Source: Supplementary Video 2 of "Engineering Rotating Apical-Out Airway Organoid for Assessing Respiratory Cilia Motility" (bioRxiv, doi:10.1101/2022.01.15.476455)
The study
The authors grow organoids from human bronchial basal stem cells, about 500 cells per well, in suspension without extracellular matrix. The organoids are "apical-out": the surface that carries motile cilia faces the outside. The authors look for ways to assess cilia motility in healthy, drug-treated and patient-derived organoids.

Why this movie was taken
It shows a mature organoid (day 21 to 28 of differentiation) after transfer from suspension into a gel of 40% growth factor reduced Matrigel. No drug treatment is mentioned; the cell donor is not stated for this movie. It is a single-panel transmitted-light colour view with no fluorescent marker, so the colours do not report any molecule. The methods describe 30-second recordings on an EVOS FL Auto 2 microscope, the day after embedding; the exact timing of this file is not stated, and no clock or scale bar is visible. The small bright bodies beside the organoid are not identified by the paper.

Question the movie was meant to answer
How does an apical-out organoid behave when it is surrounded by Matrigel, and does it move or stay still?

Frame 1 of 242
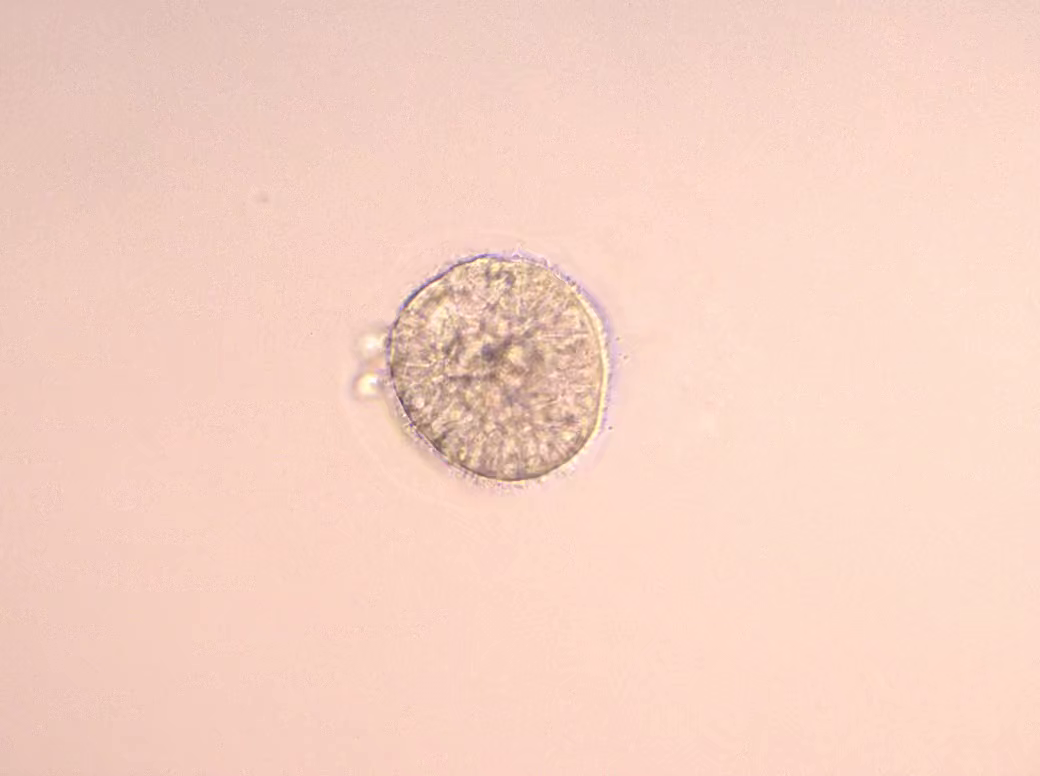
This organoid is a closed ball of human airway epithelium with its polarity turned outward, so multiciliated cells present their motile cilia to the surroundings instead of to an enclosed lumen. In airway epithelium generally, dynein motors use ATP to slide the microtubule doublets of each cilium, and the resulting asymmetric strokes drive fluid along the surface. A freely suspended ball with outward cilia should feel the opposite reaction and swim or turn, provided enough cilia beat in compatible directions. Matrigel replaces that free fluid with a soft, porous gel, so the experiment asks whether ciliary force can still move the whole tissue, or whether the gel holds it still while its cilia beat.

Here the epithelium is intact and compact: its outline is smooth and nearly round, and fine radial streaks inside suggest tall cells arranged from centre to surface, with no obvious open lumen. A thin fuzzy fringe surrounds much of the edge, as expected for outward-facing cilia, though single cilia are not resolved. Two rounded, refractile bodies sit against one flank, possibly shed or dying cells. A faint curved line just outside the organoid may mark a fluid-filled pocket in the gel, but could be optical. One still frame cannot show beating or rotation.

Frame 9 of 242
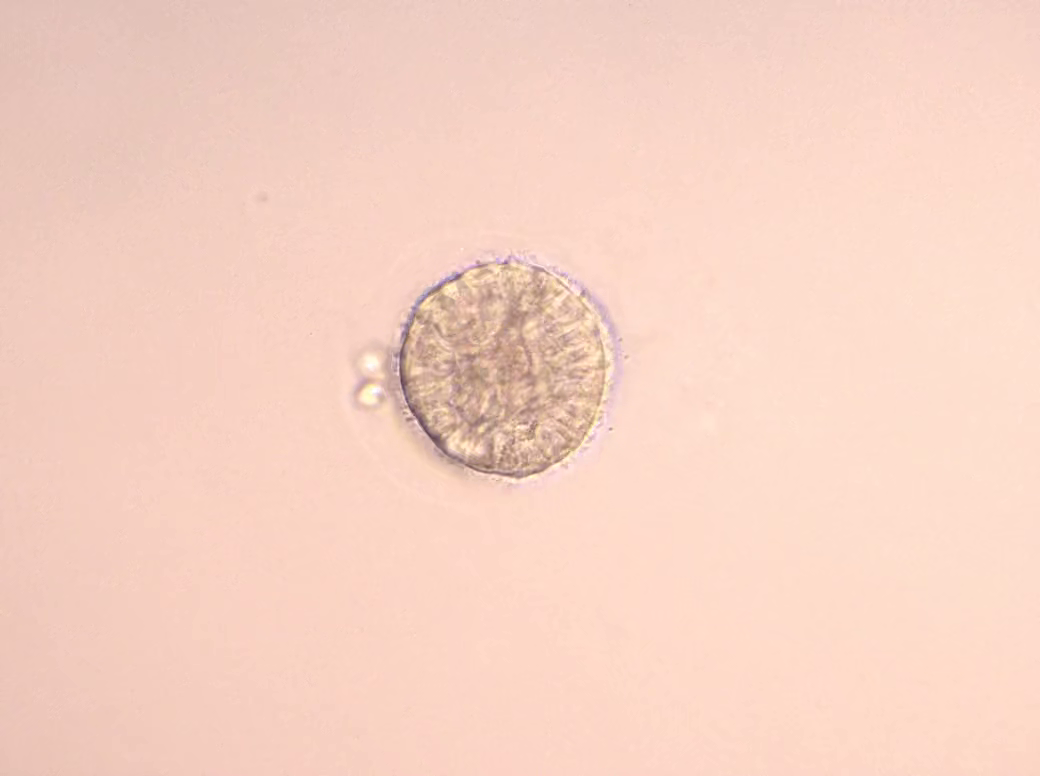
The organoid is spinning in place, so Matrigel has stopped it from swimming away but has not locked it still. Its inner cell pattern is replaced within a few frames, and a cleft in the epithelium appears at the upper rim, deepens, then disappears while the outline becomes round again. The cleft does not travel around the edge, so the ball is probably rolling partly toward or away from the viewer, presenting different profiles of a slightly irregular tissue. Contraction is unlikely: airway epithelium does not fold and unfold this fast (about a second, if the file spans 30 seconds).

The specks on the opposite side stay put, which argues against stage or focus drift. The two refractile bodies slide about an eighth of the organoid's radius along the flank and then stop, so they are loosely held beside the organoid, not carried round by it. Beating cilia, still unresolved in the fringe, are the likely motor. Their strokes must add up to a net torque, probably working against a thin fluid layer. The outward apical surface may also grip Matrigel poorly, since integrins that bind laminin are typically basal.

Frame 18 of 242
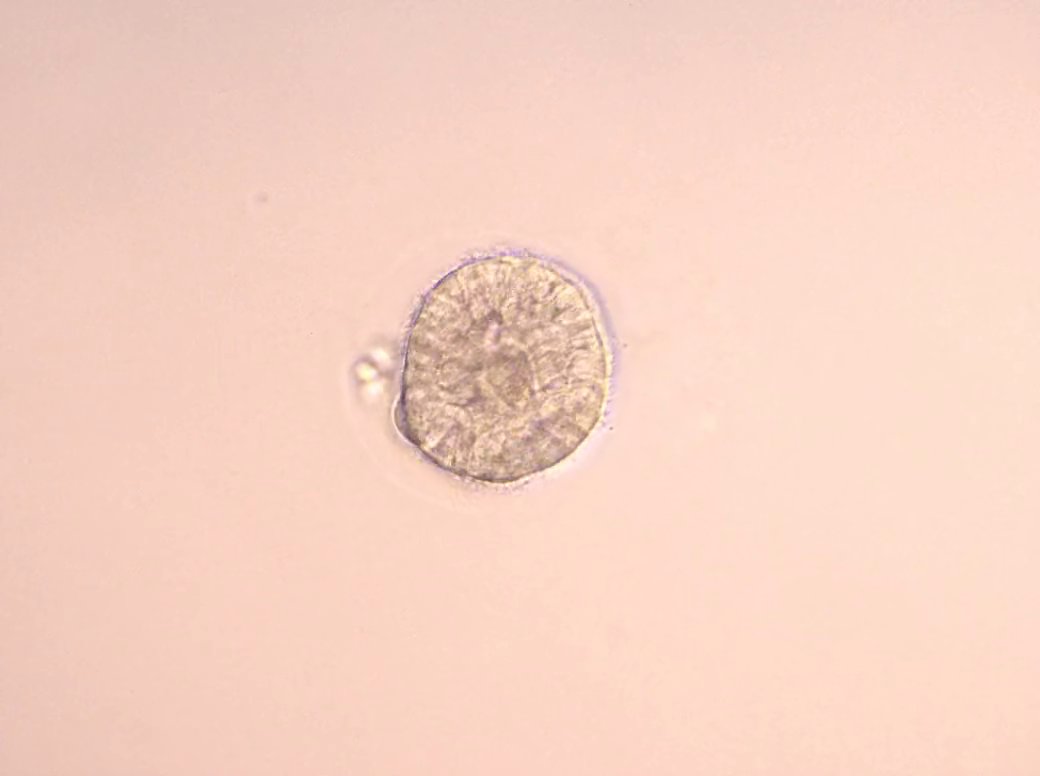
The organoid keeps rotating, and a clear, smooth bulge on its surface now serves as a natural tracer. The bulge appears fully formed at the lower flank within two frames, then rides clockwise along the rim toward the two refractile bodies, covering about 35 to 40° by the current frame. This arc measures only the part of the rotation that lies in the plane of view, so it sets a lower limit on the speed of turning. The bulge's sudden arrival suggests it rolled into view rather than formed there, since membrane blebs usually take seconds or longer to grow. It is probably a swollen or extruding cell still attached to the epithelium.

The dark spot and oval outline near the centre also keep changing, as expected if different depths of a compact core, perhaps with a small cavity, pass through focus. The whole tissue stays in place, so ciliary force still seems to yield spin without travel. The refractile bodies now reverse their earlier slide, moving about a sixth of the organoid's radius in the direction the epithelium passes, and rearrange. They are loosely held and probably pushed by the passing surface or jostled by cilia-driven flow.

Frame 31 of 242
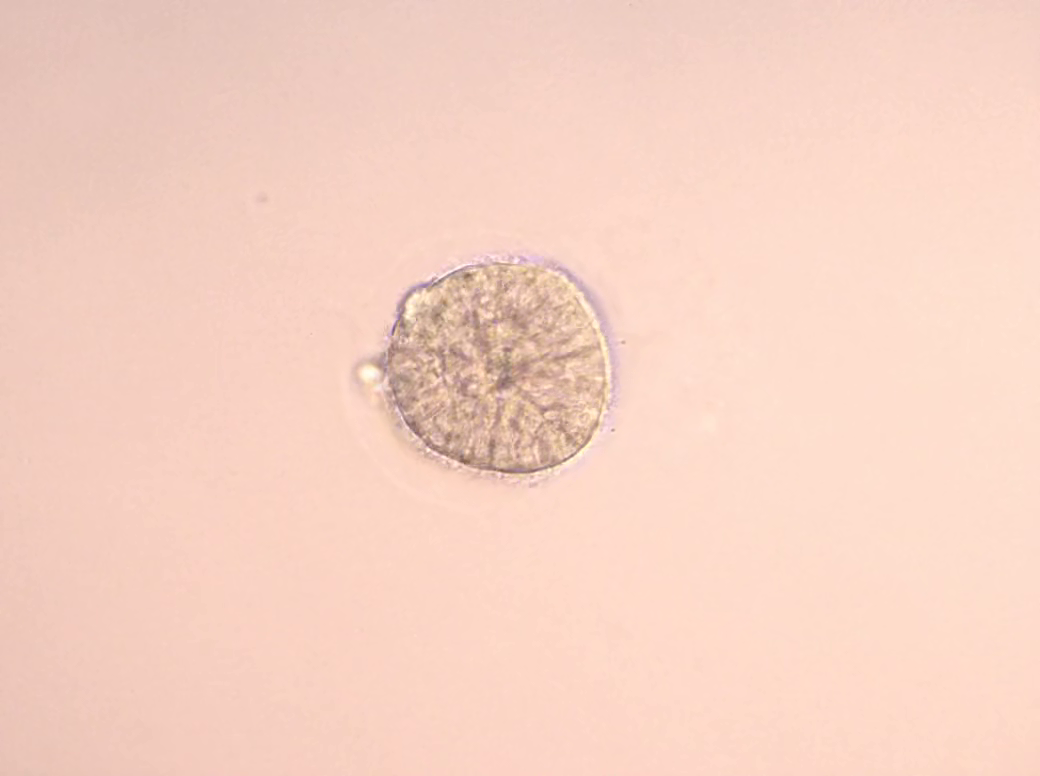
The organoid keeps turning clockwise in place, and its surface bulge passes the refractile bodies and reaches the opposite side of that flank. It covers roughly 60° of rim in this interval, close to its earlier rate, so ciliary torque appears sustained; the true rotation is probably larger, because roll in depth does not show along the rim. The bulge then flattens into a bright patch inside the rim, probably rolling out of profile rather than collapsing. A second dent on the lower rim also shifts clockwise before vanishing, again consistent with rigid rotation plus some roll in depth.

The organoid changes from slightly tall to nearly round as a non-spherical tissue presents a new profile. Its flank now meets the refractile bodies, leaving only one clearly visible; the others may be hidden or displaced. Radial streaks now converge on a dark centre, which fits tall cells with their bases inward around a compact core.

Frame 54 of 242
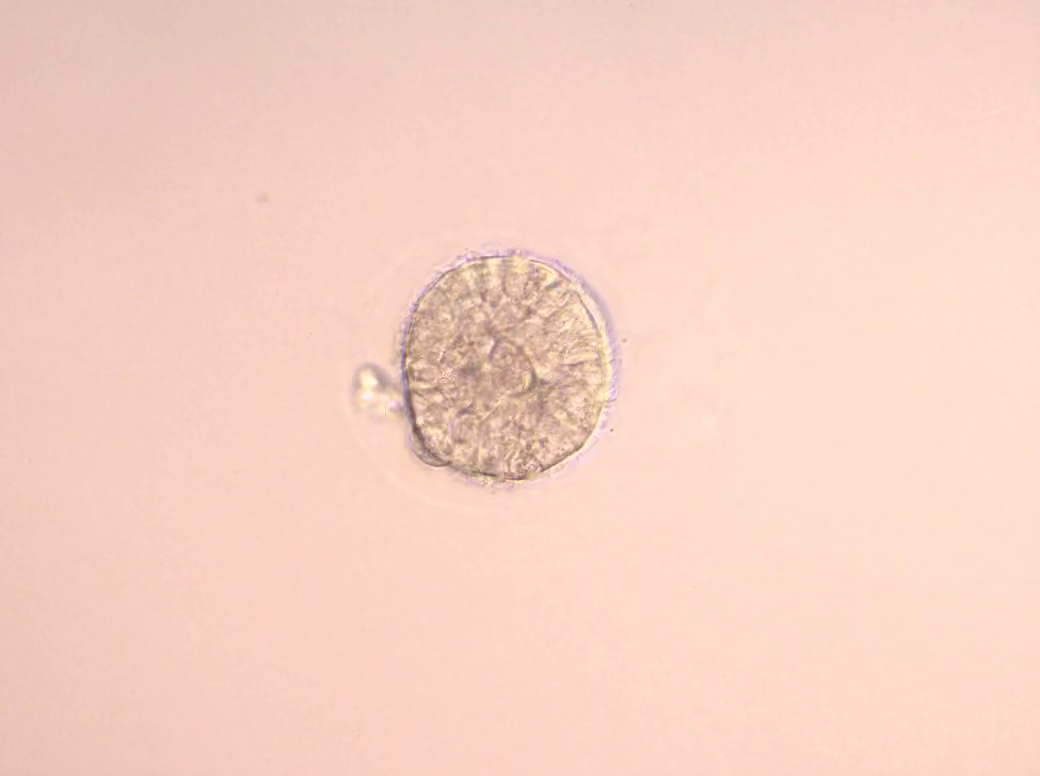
The organoid has now completed more than one full turn, because its landmarks return in the same order: the cleft reaches the upper rim again and vanishes, then the smooth bulge reappears at the lower flank and again moves clockwise toward the refractile bodies. The oval outline near the core also returns. This repeat supports a nearly rigid tissue turning about a steady, tilted axis, rather than folding or blebbing. A turn takes about 38 frames, or nearly 5 seconds if the file spans 30 seconds, faster than the bulge's arc along the rim alone would suggest.

A repeating path implies that the net ciliary torque keeps its direction. Probably the multiciliated cells hold their beat orientations and the uneven pattern of ciliation travels with the tissue.

Several refractile bodies are visible again, so at least some were probably hidden. The cluster first slides back by more than a fifth of the organoid's radius, against the adjacent epithelium, then starts forward again as the bulge returns, so it stays outside and rocks in place instead of circling with the tissue.

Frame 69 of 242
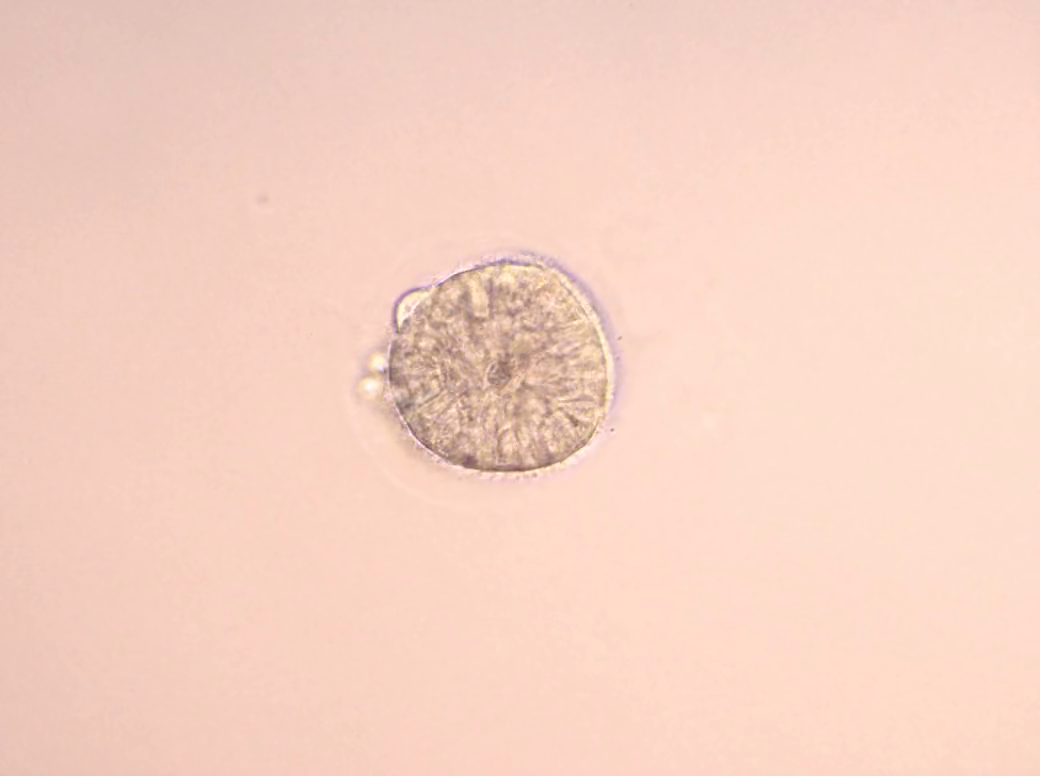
The organoid enters a second lap with the same sequence of landmarks as the first, so its cilia keep delivering torque about much the same tilted axis. The surface bulge rides about 80° clockwise past the refractile bodies, a lower-rim dent shifts clockwise and vanishes, and the tissue changes from tall to rounder as radial streaks again meet at a dark core. At this scale viscosity dominates and inertia is negligible, so the organoid cannot coast: continued turning means the cilia are pushing throughout, even though their beat is unresolved.

The bulge's return in similar form argues against a transient bleb. Its smooth edge lacks an obvious ciliary fringe, so it is probably a swollen, extruding or non-ciliated cell. It looks flatter beside the refractile bodies and rounder beyond them, either because it is soft and squeezed there or because its profile turns. The bodies go along with the epithelium for about a seventh of the organoid's radius and then stay behind, implying that the surrounding gel retains them while the epithelium slips past.

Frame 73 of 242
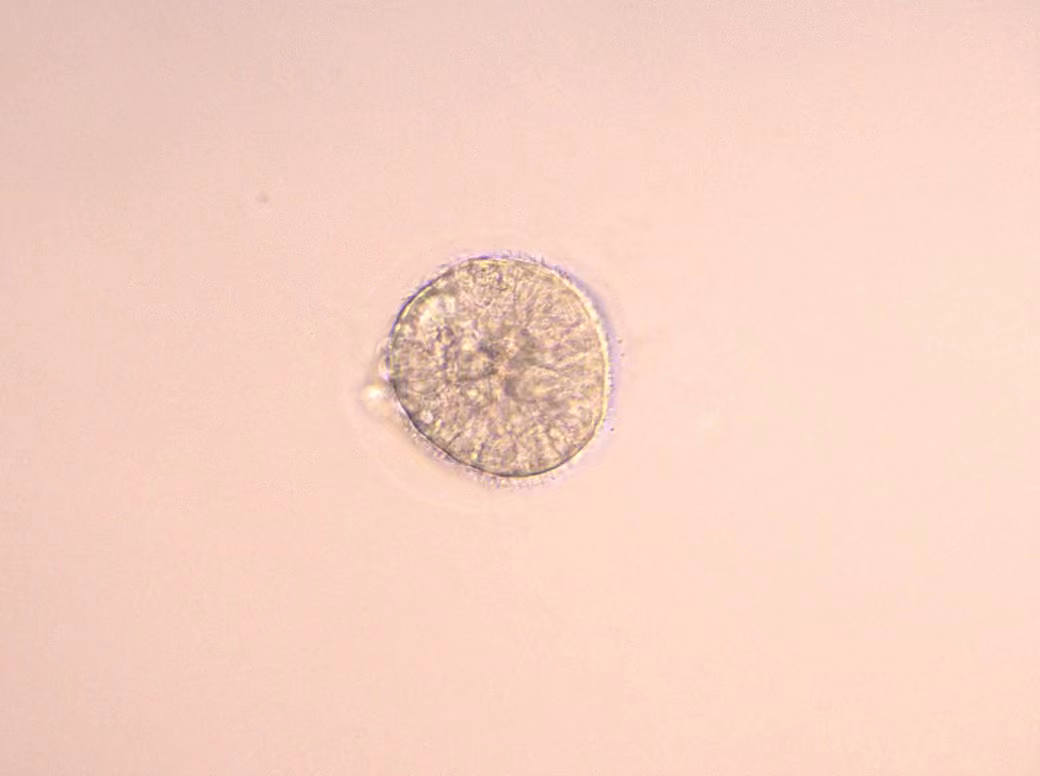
The organoid keeps rolling under ciliary torque, carrying its surface bulge out of profile for the second time. The bulge flattens over one or two frames (0.1 to 0.25 seconds if the file spans 30 seconds), and a pale patch remains just inside the same stretch of rim. A cell retracting a bleb normally needs far longer, so the bulging cell has most likely turned onto the face toward or away from the viewer. The bulge had likewise just flattened at frame 31, so this lap again took about 38 to 39 frames.

Where the bulge stood, the epithelium now shows a fuzzy fringe, so ciliated neighbours have probably rolled into profile. This fits a surface where ciliated cells are interrupted by bare patches, an unevenness that could help produce net torque. Small rounded profiles, possibly cell apices or vesicles, also come into view inside the adjacent flank. The upper refractile body dims and appears pressed against the epithelium, while the cluster starts to slip back along the flank.

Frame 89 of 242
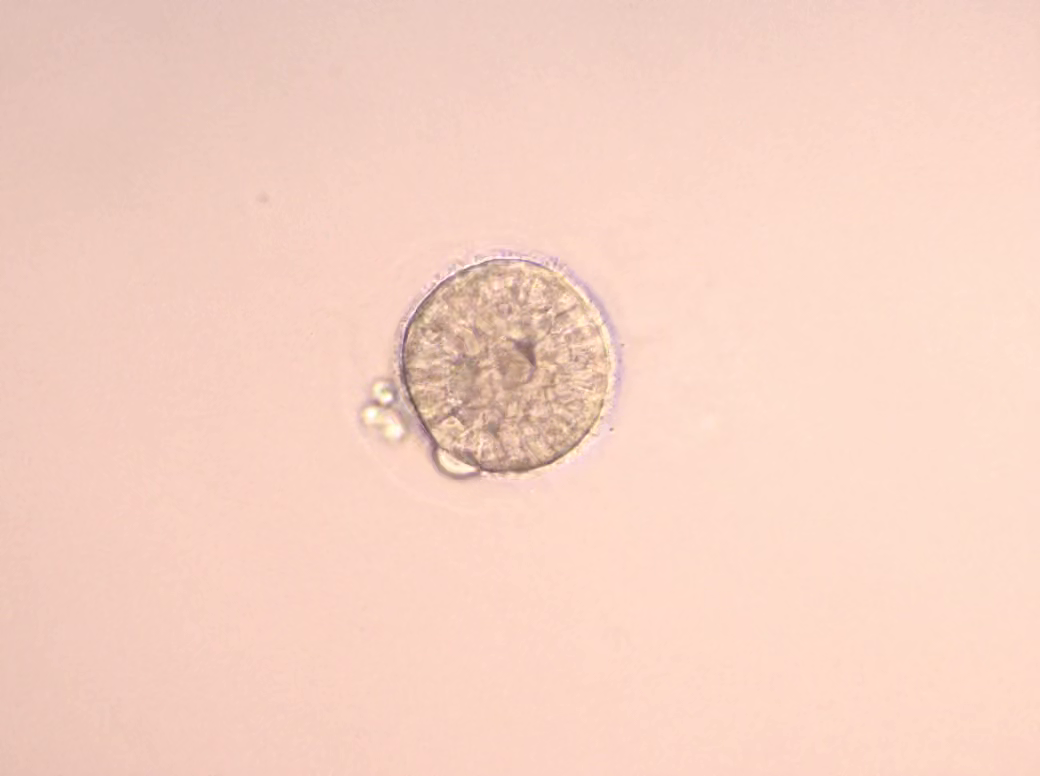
The organoid starts its third lap, with ciliary torque still turning it about much the same tilted axis. The cleft crosses the upper rim, the epithelium there flattens and rounds up, and then the clear bulge enters profile at the lower flank for the third time. The bulge shows first as a pale patch just inside the rim and then as a smooth-edged dome, so it is rolling into view rather than inflating. Its timing fits a lap of about 35 to 40 frames, or 4 to 5 seconds if the file spans 30 seconds, with no obvious slowing.

The dark spot and oval outline return near the centre together with the bulge, as they did in earlier laps. They are therefore fixed parts of the tissue, perhaps a small cavity or debris in the core. Just before the cleft, a clear crescent lies beneath a smooth edge, possibly another thin or swollen cell. As the rounder profile withdraws from its neighbours, at least three refractile bodies are exposed, which supports hiding rather than loss.

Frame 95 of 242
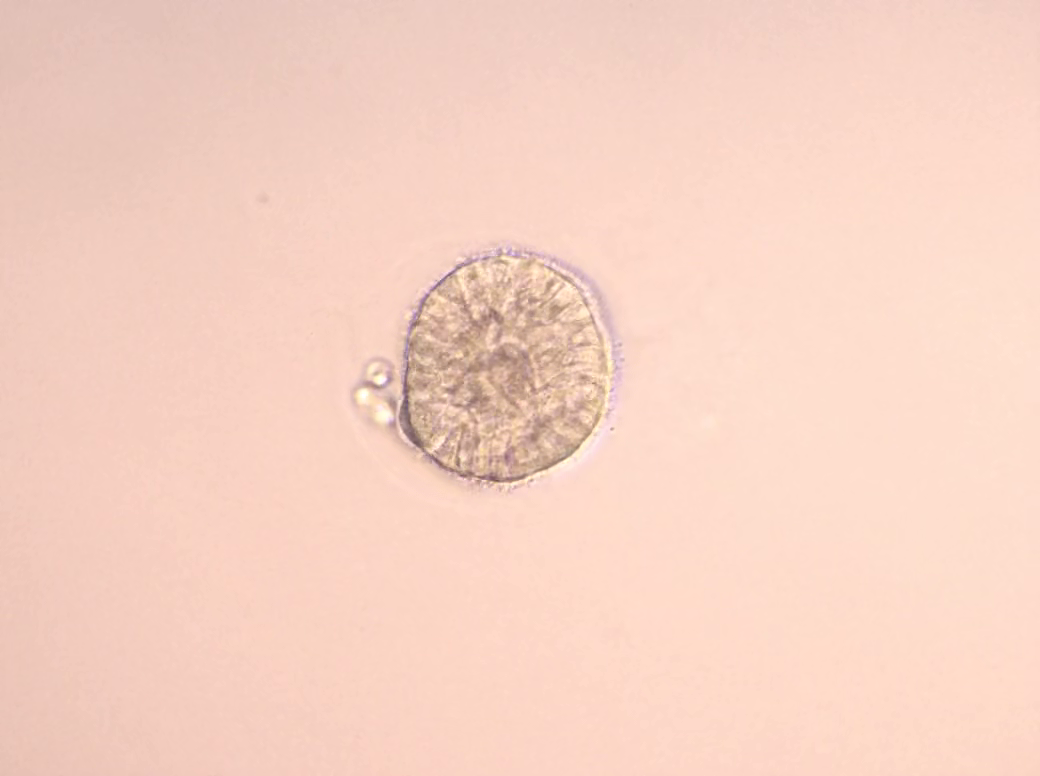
The organoid's cilia keep turning it in the same sense, and the smooth bulge rides about 35° clockwise up the flank to meet the refractile bodies. The tissue grows taller and narrower in profile as it did on earlier laps, so this is probably its uneven shape rolling round. The bulge sinks from a tall dome to a low, dark cap, but it flattens while still clear of the bodies. That weakens my earlier idea that they squeeze it flat, and favours a turning profile, although pressure from the gel remains possible.

The refractile bodies shift together by nearly a fifth of the organoid's radius, in the direction the epithelium moves, starting before the bulge arrives. The passing surface probably drags or pushes them, since ciliary pumping that drives this spin should push fluid the opposite way. The dark spot in the core gives way to an oval outline, perhaps the same small cavity seen from another angle.

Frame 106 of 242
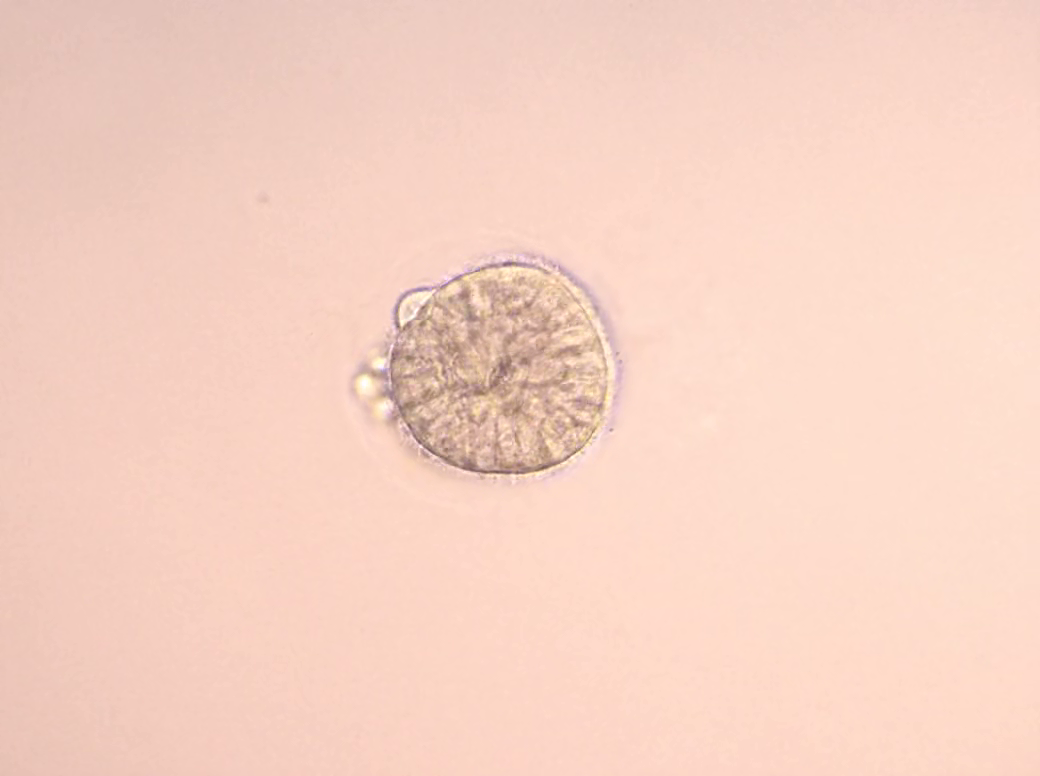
The organoid carries on through its third lap at the same pace, so its cilia show no sign of tiring or of being progressively gripped by the gel. The surface bulge rides about 65° clockwise past the refractile bodies, reaching roughly the place it held just before frame 69, one lap of about 38 frames ago. A notch rolls into the lower rim, moves clockwise, becomes a pale patch and disappears. The tissue again turns from tall to nearly round, with cells radiating from a dark core.

The bulge is flattest beside the refractile bodies and stands up as a clear dome within a few frames of passing them. That is too quick for a cell to regrow a bleb, but it fits either a turning profile or elastic recoil of a soft, swollen cell. My last note therefore leaned too far against squeezing; both may contribute. The bodies move about an eighth of the organoid's radius further with the epithelium, slow to a stop and are partly covered by the rounder flank, so the gel probably still retains them.

